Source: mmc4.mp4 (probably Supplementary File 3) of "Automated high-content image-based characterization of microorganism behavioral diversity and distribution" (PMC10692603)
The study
The authors mix three soil microbes in water, expose them to a potassium gradient in a microchamber, and use automated tracking to measure the shape and motion of each species.

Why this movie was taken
It appears to be one of three replicate movies of the mixed suspension. It contains zoospores of the plant pathogen Phytophthora parasitica (over 10 µm), the ciliate Vorticella microstoma (over 30 µm; free-swimming or sessile stalked forms) and the bacterium Enterobacter aerogenes (about 2 µm). KCl (0.5 µl, 500 mM) was added at a side inlet and spread passively; filming began at the 5 min time point. In the paper's images the KCl side is at the top. Bright field, one panel, no fluorescent markers; species are told apart by size and shape. The printed clock runs 0 to 10.01 s, about 0.07 s per frame. Scale bar 100 µm.

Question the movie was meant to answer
How are the three kinds of cell distributed, and how does each move, at different places in the field and near one another?

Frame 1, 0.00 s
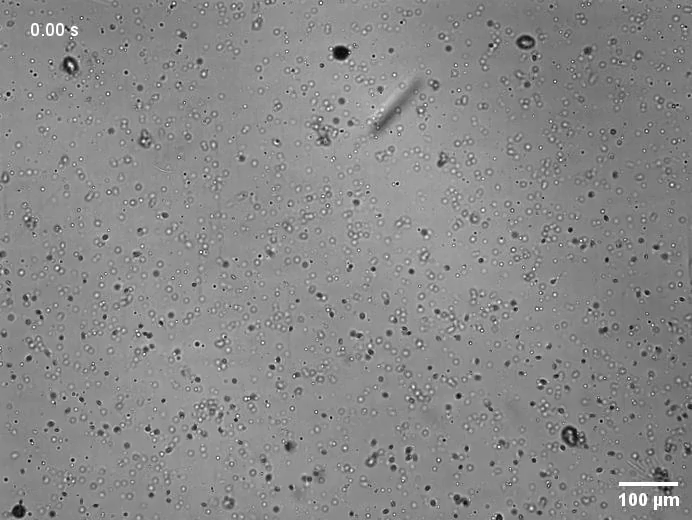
Three swimmers with very different engines share this chamber. *Phytophthora* zoospores are wall-less dispersal cells. In earlier work on *P. parasitica*, a hair-bearing anterior flagellum gives most of the thrust and makes the turns, while the smooth posterior one adds a smaller push and pauses during turning (PMC9068220). *Vorticella* drives water with cilia and feeds on bacteria. Its sessile form can recoil on a calcium-triggered contractile stalk, while its free-swimming form uses a ciliary girdle. *Enterobacter* cells, far smaller, are normally driven by rotating flagella and jostled by Brownian motion.

The potassium gradient tests whether these cells redistribute or swim differently. In earlier studies, *P. parasitica* zoospores moved away from potassium and gathered into aggregates (PMC7409359), a response that may help them collect before infecting a root.

After about five minutes of KCl diffusion, the population is already very uneven. Dark ovoids of roughly 10 µm, probably zoospores, crowd the half away from the presumed KCl inlet and thin out steeply about 400 µm from the KCl-side edge of view. This fits repulsion, but uneven loading or settling could also produce it. A few bodies about 25–45 µm across, scattered on both sides, are candidate *Vorticella*, either attached feeding cells or the round resting cysts, which average 29 µm in *V. microstoma* (PMC13731103). Fine specks throughout probably include bacteria, and the many pale rings cannot be assigned to a species because defocus enlarges small cells. No dense zoospore aggregate has formed, and one frame cannot show which cells are swimming.

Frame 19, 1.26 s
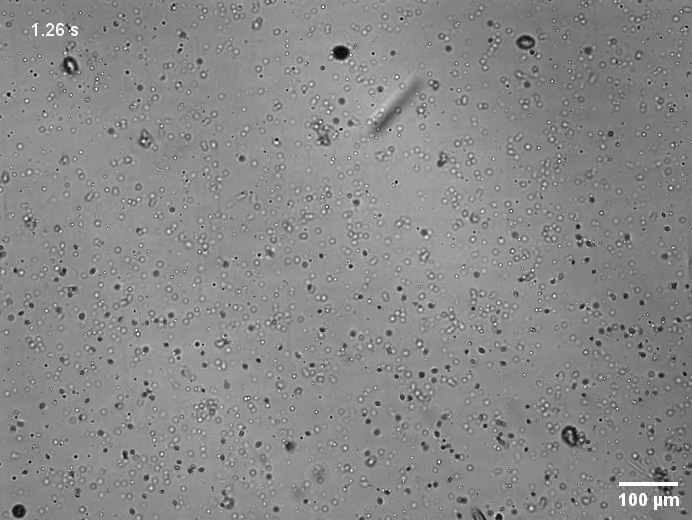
The zoospores are swimming, and those that near the sparse zone turn back. Most of the roughly 10 µm ovoids run almost straight at about 110–140 µm/s, each on its own heading, which points to flagella rather than bulk flow. About 400–450 µm from the KCl-side edge of view, at least four cells heading toward the KCl slow down, swing round and swim away within this 1.26 s. One falls from about 130 to 20 µm/s as it reverses near 0.98 s. The imbalance is therefore being maintained by turning, and settling of immobile cells explains it poorly. In other work, potassium slows zoospores and causes immediate changes of direction (PMC9068220), so it is the likeliest cause here, though no frame reports its concentration. Small groups, such as one toward a side edge, come together and loosen, so these are crossing paths rather than stable aggregates.

On the sparse side, one large attached body is pumping water. Specks stream toward it at about 10 µm/s from the side facing the zoospores and leave along both flanks in two loops, the paired vortices known from *Vorticella* feeding between close surfaces (PMC6189993). It is probably a live *Vorticella* beating its oral cilia, although no stalk is visible. The other large bodies neither travel nor recoil and may be cysts. The pale rings barely move and are probably stationary cells or particles.

One elongated body newly appearing at the edge farthest from the KCl may be a free-swimming ciliate.

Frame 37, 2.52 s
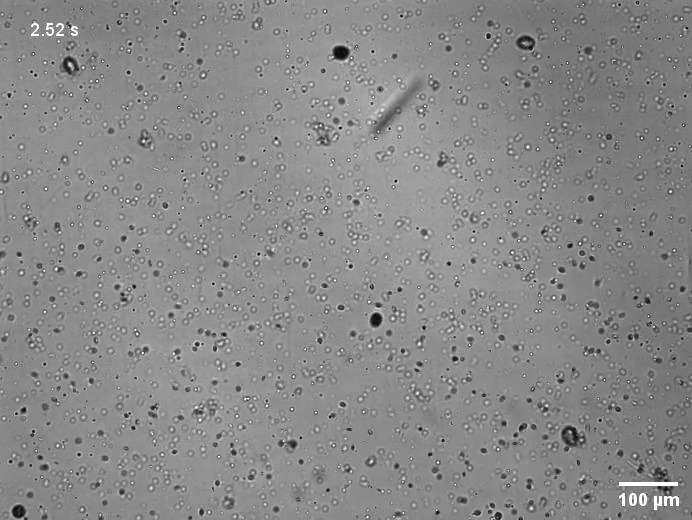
A free-swimming ciliate crosses the zoospore-rich half toward the presumed KCl side, then brakes and turns. This is the body that appeared at the far edge earlier, and its size, short cylindrical form and speed fit a *Vorticella* telotroch, the dispersal stage driven by a posterior ciliary girdle. It covers about 100 µm per 0.2 s (roughly 450–500 µm/s) until 1.89 s, swings its heading through about 90°, and slows to about 100 µm/s by 2.52 s near mid-field.

Its outline shortens from about 40 µm to a compact dark oval without clearly widening, so the cell has probably tipped end-on rather than contracted; some of the slowing may then be swimming in depth. In *Paramecium*, potassium depolarizes the membrane and calcium entry alters ciliary beating. Something similar may act here, but a spontaneous turn is equally possible.

Zoospores keep swimming without visible mass displacement by the ciliate, and remain scarcer toward the KCl.

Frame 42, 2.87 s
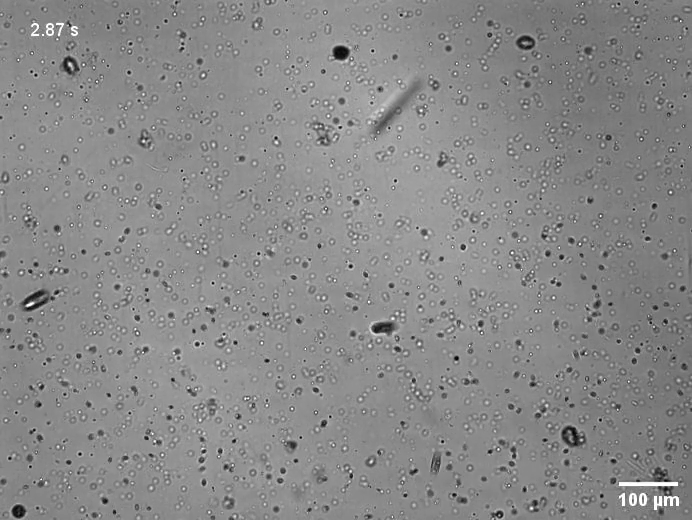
Three free-swimming ciliates, all probably *Vorticella* telotrochs, are now in view, each in a different phase of swimming. The first pivots almost in place for about 0.3 s, then shows its full length of about 40 µm again within one 0.07 s step, pointing across the gradient. This supports a cell tipped end-on and coming level over a slow contraction and re-extension.

A second enters at a side edge at about 300–400 µm/s and curves through roughly 50° from a heading toward the KCl to a more crosswise one. Its body axis follows the path without a stop or reversal, so it is probably steering by uneven ciliary thrust. A third enters from the edge farthest from the KCl at about 550 µm/s, heading straight toward it.

Two cells turning at similar distances from the inlet could reflect potassium sensing, but two are too few to exclude spontaneous turns. Zoospores keep rearranging individually, with no visible collective scatter around the ciliates.

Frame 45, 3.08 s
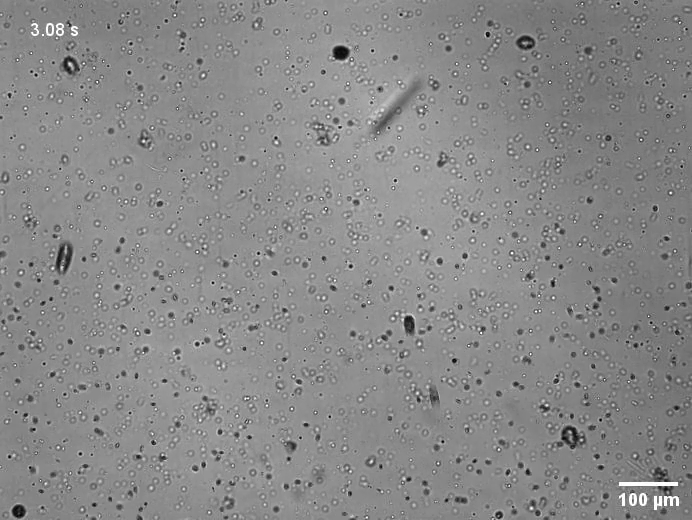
The ciliates steer without a common response to the gradient. The second one now bends back toward the KCl side, its heading and body axis rotating together by some 40–50° while it holds about 400–450 µm/s. Since it had just curved the opposite way, its earlier turn is weaker evidence of potassium sensing than I suggested. Alternating bends without braking fit the side view of a helical path, common in ciliates whose cilia beat obliquely, although part of one helix is too little to be sure.

The third keeps nearly straight toward the KCl at about 530 µm/s, still among the zoospores. The first surges about 25 µm crosswise, slows, foreshortens and reappears with its axis along the gradient. Its last small shift is away from the KCl, so it is still reorienting mid-field, possibly because its ciliary thrust is briefly unbalanced.

A short row of zoospores far from the KCl breaks up within 0.07 s, as expected for crossing swimmers rather than adhering cells.

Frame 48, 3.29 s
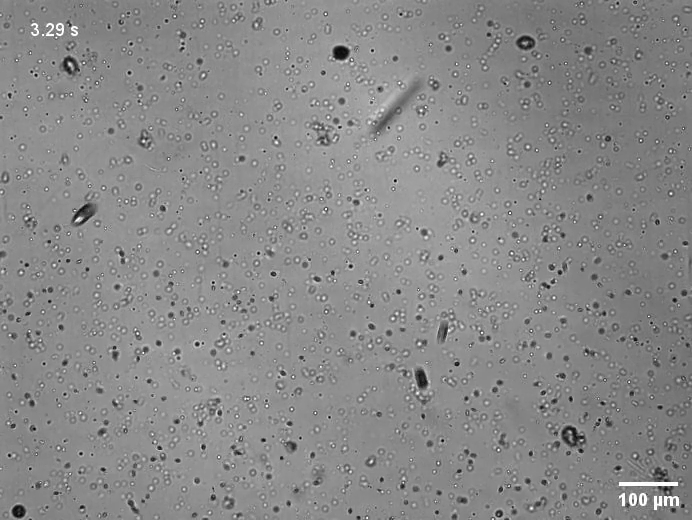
The first ciliate has finished its mid-field turn and now swims away from the presumed KCl side. It goes from near standstill to 400–500 µm/s within about one 0.07 s step, as expected if its cilia regained coordinated thrust. Having arrived heading toward the KCl, it has effectively turned back, much like a ciliate avoiding reaction. Yet the third passes in the opposite direction at over 500 µm/s and continues toward the KCl through the same zone, so no shared potassium threshold is turning them. The two come within about one body length (roughly 40 µm centre to centre) without stopping. The third's heading tilts slightly away, perhaps through their flow fields or its own helical path.

The second bends crosswise again, by about 40°, at roughly 400 µm/s. A third alternating bend strengthens the helical-swimming explanation.

Zoospores keep rearranging individually, with no visible mass scatter around the passing ciliates, and their scarcity toward the KCl persists.

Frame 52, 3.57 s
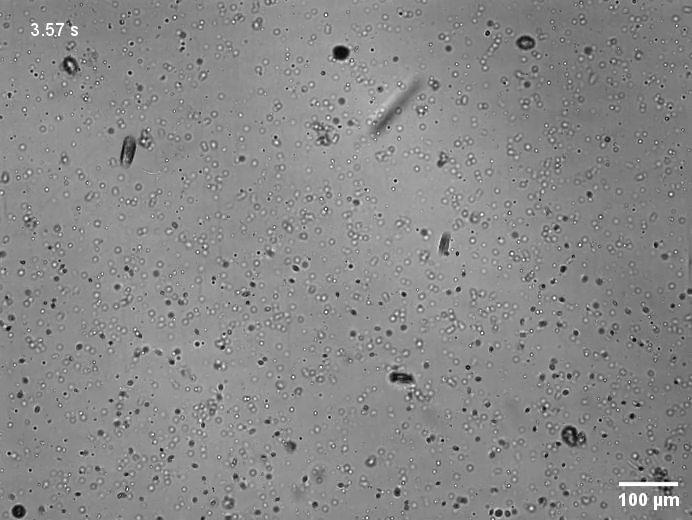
The first ciliate has not settled on a course after all; my note that its turn was finished was premature. Its run away from the KCl ends after roughly one more 0.07 s step (about 25 µm). It then foreshortens to a compact dark oval almost in place and reappears lying crosswise, accelerating to about 400 µm/s by 3.57 s. Such repeated stop-and-reorient bouts suggest its ciliary thrust is being interrupted, perhaps by calcium entry that changes the beat. Potassium, contact or spontaneous switching could each be the trigger.

The second swings about 40° back toward the KCl at a steady 450–490 µm/s, its axis turning with its path. This fourth alternating bend gives a cycle near 0.5 s and strengthens the case for helical swimming.

The third runs almost straight toward the KCl at about 530 µm/s and has now left the densest zoospores. Two ciliates thus advance where zoospores are scarce, so no shared repulsion is evident. The zoospores neither follow nor scatter.

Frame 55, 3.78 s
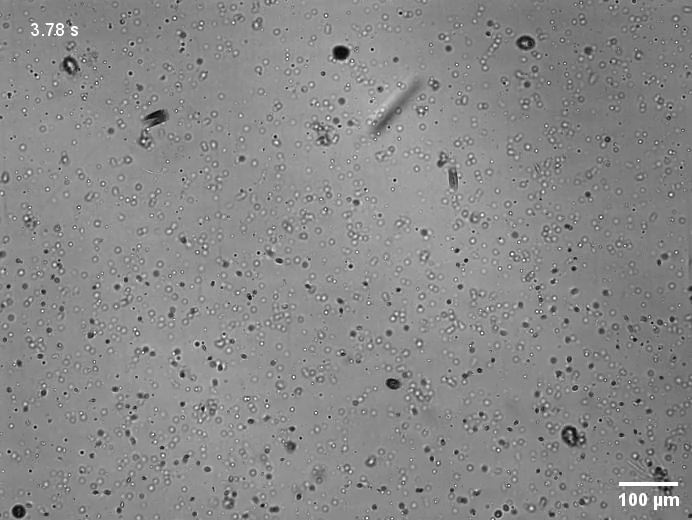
The first ciliate is caught in another stop-and-reorient bout. Its crosswise dash falls from about 240 to 100 µm/s as it foreshortens to a compact oval, then it shifts slightly back and begins to lengthen. Its thrust is probably interrupted repeatedly, perhaps by calcium-triggered changes in ciliary beat, though tipping means some swimming may be in depth. Since the other two never stall, a trigger within this cell or at its location seems likelier than potassium alone.

The second swings crosswise by about 50–60° beside a stationary clump, body axis following path, while its speed dips from roughly 400 to 300 µm/s and recovers. The timing fits the next bend of its roughly 0.5 s helix, but the sharper turn and brief slowing suggest contact or drag near the clump may add to it.

The third holds 500–530 µm/s almost straight toward the presumed KCl side, showing no avoidance. Zoospores keep rearranging individually, still scarce there.

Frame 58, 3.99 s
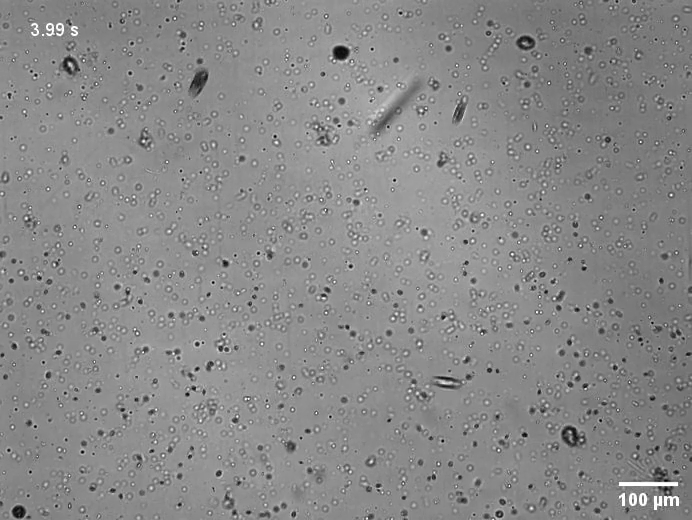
The first ciliate comes out of its stop and swims crosswise again, its in-plane speed climbing from about 290 to 580 µm/s over three steps as the compact oval draws out to its full cylindrical form. Since speed and apparent length rise together, the cell is probably levelling out of a tilt while ciliary thrust recovers. Part of the apparent stall may therefore have been swimming in depth.

The second swings about 40° back toward the KCl, body axis following, and regains 440–480 µm/s after leaving the clump. This fifth alternating bend again favours a helical path.

The third brushes past or over another small clump at an undiminished 540–560 µm/s, then veers about 25°. Nearness to a clump alone therefore does not slow a telotroch, which weakens my suggestion of drag on the second. The veer could be deflection by the clump or its own helix.

Two ciliates still advance toward the KCl, while zoospores keep rearranging individually and remain scarce there.

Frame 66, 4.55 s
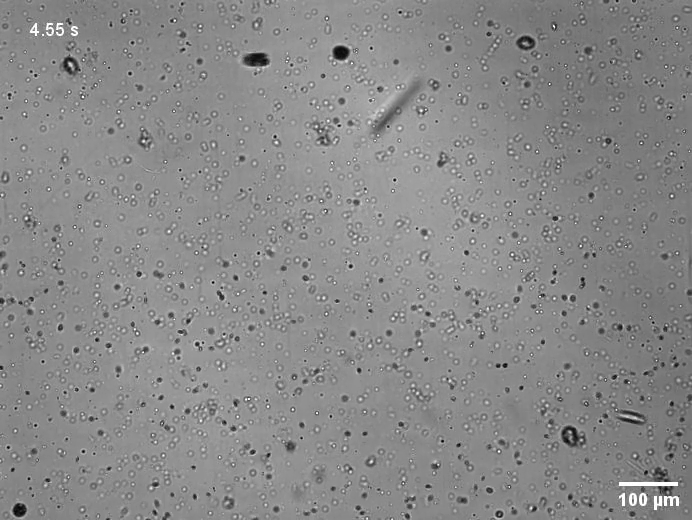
The second ciliate, which had been bending steadily toward the KCl, now makes a stop-and-turn. It brakes from about 500 to 130 µm/s, foreshortens into a compact oval by 4.20–4.27 s, and lengthens again while swimming off crosswise and slightly away from the KCl at about 360 µm/s, a turn of roughly 120°. This breaks its bending rhythm, so it is probably more than another helical turn. A brief change in ciliary beat, as in an avoiding reaction, fits, though tipping in depth could exaggerate the stall. Stalling is therefore not peculiar to the first cell, as I had suggested.

Potassium may have triggered the turn, yet the third ciliate goes equally far toward the KCl at about 530 µm/s and leaves the field without braking. It fades on the way, so it may be at another depth.

The first finally sustains a run, crosswise at 530–600 µm/s, passing about 50 µm from a large stationary body that does not recoil.

The zoospores, by contrast, respect a boundary. In this interval about six more head toward the KCl, slow about 400–450 µm from that edge and turn back, so both ciliates are swimming where almost no zoospore goes.

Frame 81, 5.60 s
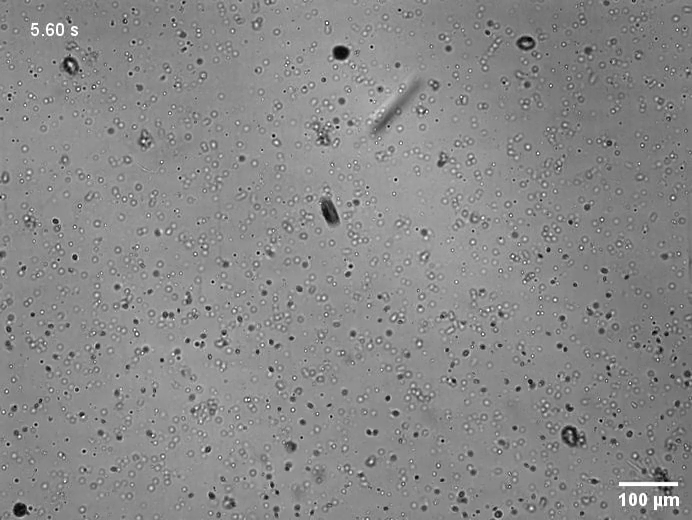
The last ciliate in view now reverses away from the presumed KCl side and sustains the run. Its previous turn did not hold: by 4.76 s it was heading obliquely back toward the KCl at about 390 µm/s. It then slows to about 170 µm/s and foreshortens by 4.90 s, and by 5.04 s it is swimming directly away, holding roughly 440–480 µm/s. Two stop-and-turns close together on the KCl side, followed by a retreat, strengthen the case for a potassium-triggered avoiding reaction, perhaps through depolarization and calcium entry. Still, the third ciliate passed through this side without braking, so spontaneous turning remains possible.

Retreating, the cell's axis swings alternately, consistent with resumed helical swimming. It crosses a small clump without slowing, and the clump stays intact, so the two may be at different depths or the clump attached.

The first ciliate has left the field, probably continuing its crosswise run. Zoospores keep advancing to about 400–450 µm from the KCl-side edge and turning back there, about six of them in this interval, so the edge of the dense population stays where it was.

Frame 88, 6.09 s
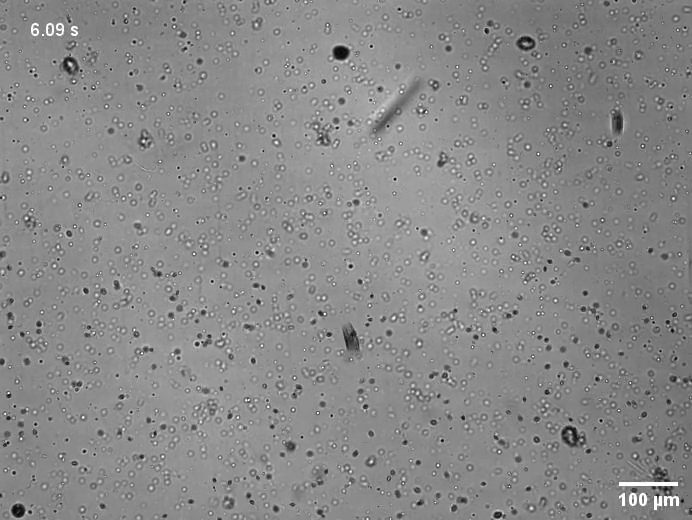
Two ciliates, both probably *Vorticella* telotrochs, now swim away from the presumed KCl side. The second keeps its retreat going, crossing about 215 µm in 0.49 s (roughly 440 µm/s) and re-entering the zoospore-rich half without another stop. Its axis tilts, straightens along the gradient by 5.74–5.88 s, then tilts the same way again by 6.02 s. That cycle of about 0.4 s is close to its earlier rhythm, so helical swimming has resumed and ciliary thrust is steady again.

Another enters from the KCl-side edge by 5.74 s, heading straight down the gradient at about 500–570 µm/s with a slight weave. It could be the third cell returning after turning beyond the field, or a different one. If it is the third, its earlier unbraked exit counts less against potassium avoidance. Its own turn was not seen, however, so the shared heading is only suggestive.

Zoospores near the retreating cell keep moving individually, without mass scatter, and remain scarce toward the KCl.

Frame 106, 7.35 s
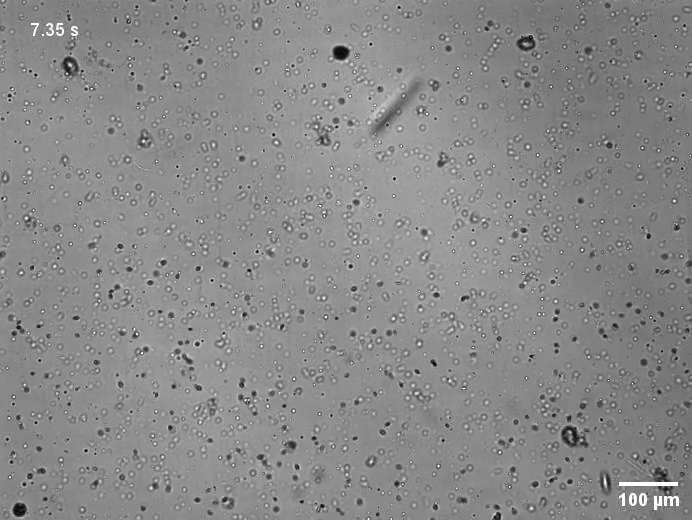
The two ciliates, both probably *Vorticella* telotrochs, keep swimming away from the presumed KCl side, with neither stopping nor reversing. The second holds roughly 450–480 µm/s through the densest zoospores and leaves by the far edge between 6.72 and 6.93 s. The newcomer crosses most of the field along the gradient, varying between about 430 and 550 µm/s. Its axis tilts alternately to either side between 6.30 and 6.93 s while its mean course stays straight, so it is probably also swimming a helix with steady ciliary thrust.

Uninterrupted runs down the gradient after the second cell's stops near the KCl fit a bias in which falling potassium suppresses turning. However, the third cell ran just as smoothly up the gradient, so individual variation remains possible.

The newcomer passes about 70 µm from a large stationary body, which does not recoil. A few zoospores crowd a small clump around 7.14 s and are gone by 7.35 s, suggesting passing contact rather than aggregation. Zoospores remain scarce toward the KCl.

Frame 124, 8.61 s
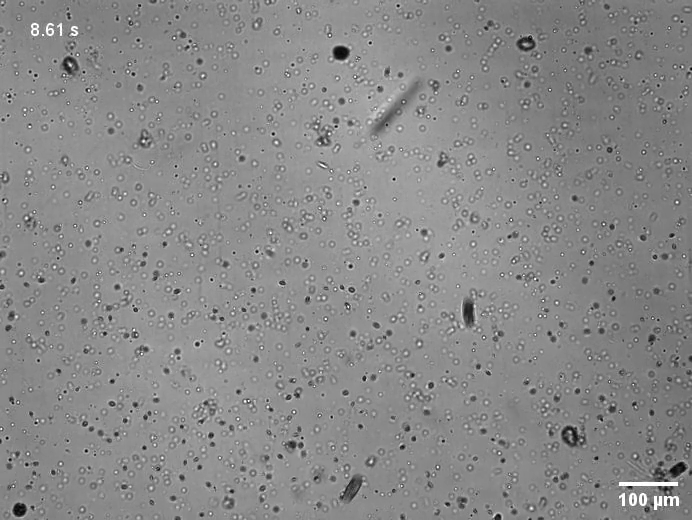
Telotrochs keep coming back into view, so the earlier retreats did not clear them from this zone. The newcomer leaves by the far edge before 7.56 s. By 7.98 s a ciliate enters from that edge heading toward the presumed KCl side, possibly the same cell turned around out of view. It holds about 540 µm/s through the zoospores, weaving only slightly, which suggests steady ciliary thrust and weakens the idea that rising potassium readily triggers turning. Another enters from the far edge at 8.47 s and also heads obliquely toward the KCl at about 500 µm/s.

In the far corner, where potassium should be lowest, a third telotroch makes a full stop-and-turn. It enters from the side by 7.91 s at up to 500 µm/s, brakes to below 50 µm/s, stands as a compact oval from 8.19 to 8.33 s, then lengthens and swims back the way it came. Contact with the clump beside it or a spontaneous change in ciliary beat could be the trigger.

Zoospores at their boundary keep turning back, about six in this interval. A dark ovoid of roughly 10 µm on the sparse side swims obliquely away from the KCl at about 270–290 µm/s. That is twice the zoospores' usual 110–140 µm/s, so it may be another species.

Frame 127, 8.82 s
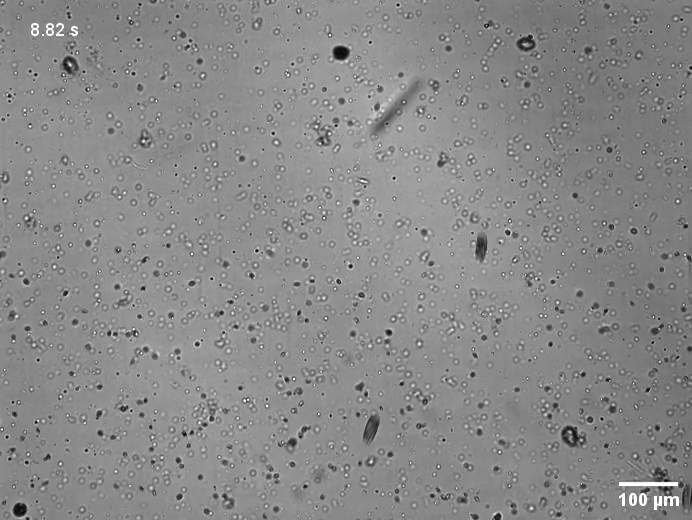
The telotroch in the far corner, on the zoospore-rich side, makes a second stop-and-turn. Its body foreshortens to a compact oval at 8.68 s, then lengthens along the gradient and leaves, accelerating from about 130 to 400 µm/s away from the presumed KCl side. Two reorientations within half a second, where potassium should be lowest, show that these turns do not need high potassium. A spontaneous change in ciliary beat or contact with the clump beside it could be the trigger.

Two other telotrochs swim smoothly toward the KCl at about 540 and 500 µm/s. The leader's axis rocks from side to side while its course stays nearly straight, as in helical swimming.

On the sparse side, the fast dark ovoid keeps heading away from the KCl at about 300 µm/s, well above the zoospores' usual speed. A paler, slender swimmer crosses the gradient at about 340 µm/s, drifting slightly away; it is faster still and is probably another species. Zoospores still show no mass scatter around the ciliates.

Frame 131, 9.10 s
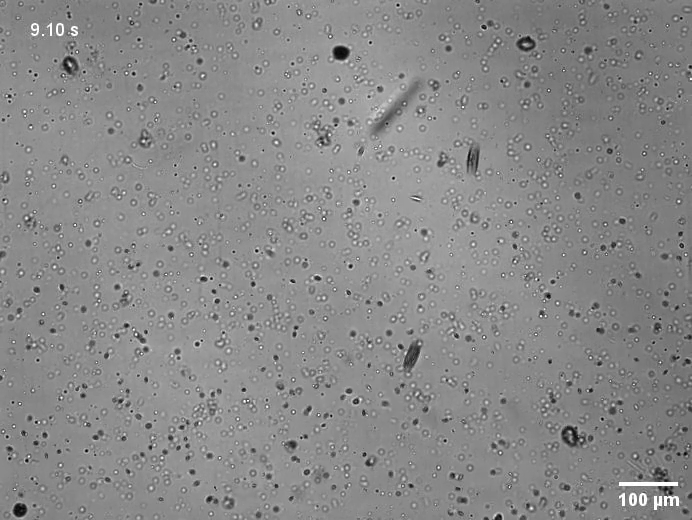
Both telotrochs keep their ciliary thrust steady up the presumed gradient, one now well inside the zoospore-poor side and the other leaving the densest zoospores. The leader holds about 530 µm/s while its axis tilts to one side and back over roughly 0.3 s, part of a sway that repeats about every 0.4 s, without changing its mean course. The follower takes a more oblique route at about 500–540 µm/s. Its path swings from about 28° to 37° off the gradient and back to about 22°, with body axis following, as expected for helical swimming. Neither brakes, so rising potassium again fails to trigger turning in these two cells.

At 9.03 s a zoospore lies almost touching the follower's rear, yet one step later it is left behind, so the ciliate's wake does not noticeably tow it.

The pale, slender swimmer continues crosswise, easing from about 380 to 320 µm/s. On the sparse side, the fast dark ovoid still swims away from the KCl at roughly 280 µm/s, about twice a typical zoospore's speed, so its course is poor evidence about zoospore repulsion.

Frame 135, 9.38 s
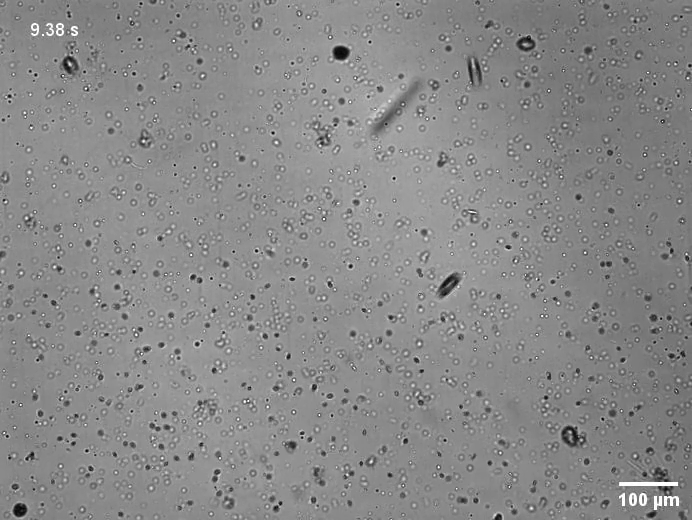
The telotrochs' cilia keep driving them toward the presumed KCl side, but the follower now bends markedly across the gradient without stopping. Its heading swings from about 15° to 45° off the gradient over 0.28 s and its body axis turns with it. Its speed dips only from about 520 to 460 µm/s before recovering. The cell stays elongated throughout, so this is steering under continuous thrust rather than another stop-and-turn. The next, wider bend of its helix is the likeliest cause, though a potassium-biased turn could begin the same way.

The leader, nearer the KCl inlet, holds about 530 µm/s while tilting to one side and then the other. Because it sways without turning away, a shared potassium threshold again looks unlikely.

The pale, slender swimmer keeps crossing at a steady 340 µm/s or so, drifting slightly away from the KCl. Roughly 15–20 µm long, it is too large and fast for a single *Enterobacter*, and more than twice as fast as the zoospores' usual 110–140 µm/s, so it is probably another flagellate or a small ciliate. Zoospores still rearrange individually and remain scarce toward the KCl.

